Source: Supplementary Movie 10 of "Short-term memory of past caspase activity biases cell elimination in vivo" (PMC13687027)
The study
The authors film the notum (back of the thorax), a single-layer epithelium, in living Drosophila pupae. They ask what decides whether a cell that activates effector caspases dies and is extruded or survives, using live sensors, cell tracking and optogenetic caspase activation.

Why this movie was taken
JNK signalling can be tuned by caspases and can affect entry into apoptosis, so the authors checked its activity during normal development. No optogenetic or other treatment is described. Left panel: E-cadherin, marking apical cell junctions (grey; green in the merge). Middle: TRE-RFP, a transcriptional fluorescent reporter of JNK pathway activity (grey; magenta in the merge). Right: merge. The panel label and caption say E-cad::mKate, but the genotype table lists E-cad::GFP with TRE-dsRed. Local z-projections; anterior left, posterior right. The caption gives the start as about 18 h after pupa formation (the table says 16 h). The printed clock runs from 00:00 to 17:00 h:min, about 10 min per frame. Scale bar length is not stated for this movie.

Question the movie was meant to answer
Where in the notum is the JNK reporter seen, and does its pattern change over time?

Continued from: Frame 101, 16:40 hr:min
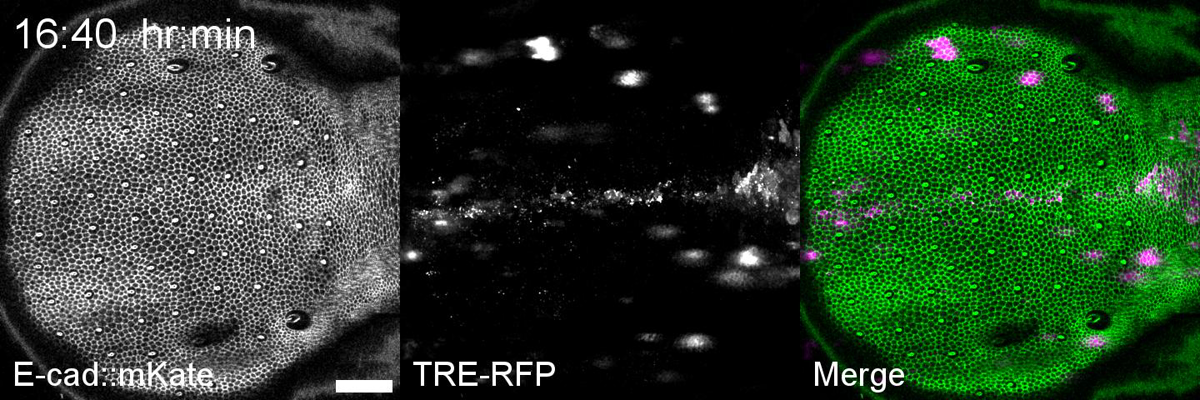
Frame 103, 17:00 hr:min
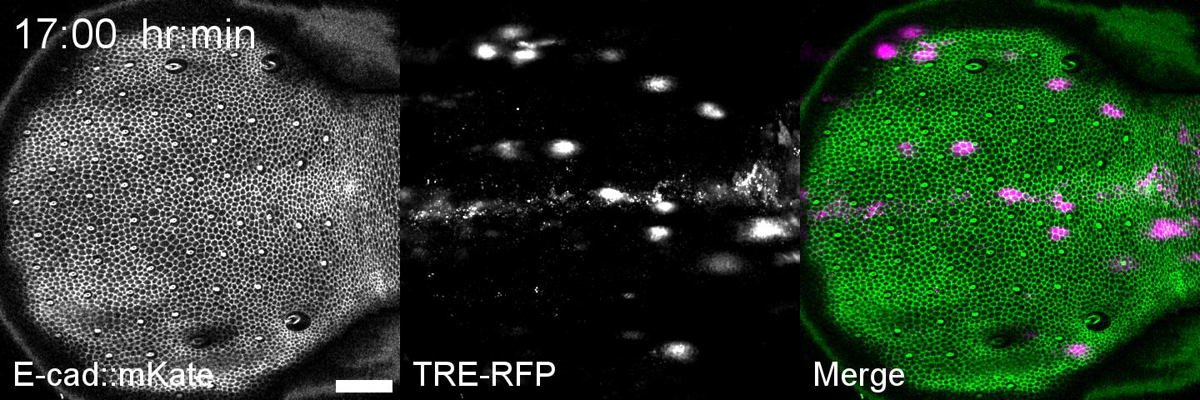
The epithelium ends the movie with JNK output still along the midline but much weaker than at the start, except posteriorly. The anterior and middle band, once made of reporter-filled cells, is now a row of puncta, and the middle stretch keeps about a third of its original signal. The posterior cluster remains the strongest epithelial territory, although it too is dimmer, with one narrow slanted patch among puncta. A small sharp-edged patch persists lateral to it near the tail end; most other lateral epithelium has no clear reporter. The loss suggests that JNK output fell along most of the midline, but stable protein cannot show when, or whether a little signalling continues.

The mobile, haemocyte-like cells again cause the fastest changes. One appears beside the middle strand at 16:50 and stays; by 17:00 another overlies a middle clump, while the puncta between them keep their arrangement. That brightening is probably overlap, not a JNK pulse.

Posterior junctions turn wavy again at 16:50 but by 17:00 are sharp and continuous, and the lateral folds move inward once more. Repeated tissue movement is therefore likelier than extrusion, and no broad JNK reporter induction accompanies it.

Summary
The pupal notum is a single epithelial sheet joined by E-cadherin junctions. It divides, matures its sensory organs and flows headward while reporting JNK history through TRE-RFP. At 00:00, reporter-filled cells form a nearly continuous midline band. Its middle stretch falls to about a third of its starting signal between about 01:40 and 08:40, then levels off as rows of puncta that persist to 17:00; the anterior part fades less. The posterior cluster stays strongest but also dims and becomes more punctate from about 09:40. Lateral epithelium remains largely negative.

Rounded, probably mitotic apices are common from 00:00 to about 02:00 and again, in smaller numbers, around 05:00–06:30, then become rare. Posterior macrochaete apices open from about 03:40 and widen by 06:20; microchaete spots appear first in lateral rows from about 05:20 and across the sheet by about 14:20, none with matching reporter. The sheet starts to flow headward after 06:00, reaches about one cell diameter per hour anteriorly by 08:00–12:00, then slows, earliest posteriorly. Mobile, probably haemocyte cells pass beneath and cause the fastest reporter changes. Posterior folds shift inward at 15:20–16:10, retreat by 16:40 and advance again by 17:00, without visible JNK induction. One reporter-positive midline cell narrows and disappears between 01:20 and 02:00, a probable extrusion; another divides beside it.

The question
Location is clear: the epithelial JNK reporter is confined mainly to the midline, strongest posteriorly, throughout. The one addition is a small positive patch that enters the view from the tail end after about 11:00, lateral to the cluster, probably carried in by the flow.

The pattern does change: the midline band loses most of its cell-filling signal, first in the middle and later posteriorly. The middle loss is largely complete before much tissue flow, survives removal of passing bodies, and occurs while off-midline puncta keep most of their brightness, so drift, haemocytes and bleaching do not explain it. Declining JNK output, with dilution by division and loss of some positive cells, is likely; a stable reporter cannot time the decline. In another movie of this study, the effector-caspase sensor GC3Ai also marks the midline but stays bright there for over 14 hours and spreads into a transverse posterior band with no counterpart here. JNK history and caspase activity therefore overlap only partly. Different animals were filmed, so no single cell's JNK level can be linked to its fate.

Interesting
First, bright bodies travel beneath the sheet, many times faster than it flows and one against the flow (15:20–15:50). They are probably haemocytes (fairly confident) with active JNK or engulfed reporter (unsure which). In embryos, macrophages switch on a TRE reporter after engulfing apoptotic corpses (PMC4912690), so here they might mark cells that have cleared extruded neighbours. A haemocyte marker with TRE-RFP, deep z-stacks, blocked engulfment and haemocyte-specific JNK inhibition would test this.

Second, midline signal changes from filling cells to puncta, earlier in the middle than posteriorly. Synthesis may fall while red protein survives in lysosomes (moderately confident), although debris from dying cells is possible. A lysosomal marker, a destabilised TRE reporter and tracking of puncta-bearing cells would test this.

Third, one strong JNK-positive midline cell divides at 01:50–02:20 and both daughters keep reporter, while its positive neighbour is lost. Similar JNK histories may thus not fix fate (low confidence, one pair of cells). Imaging TRE-RFP with a caspase sensor in the same tracked cells, and inhibiting JNK locally at the midline, would show whether JNK biases the outcome.

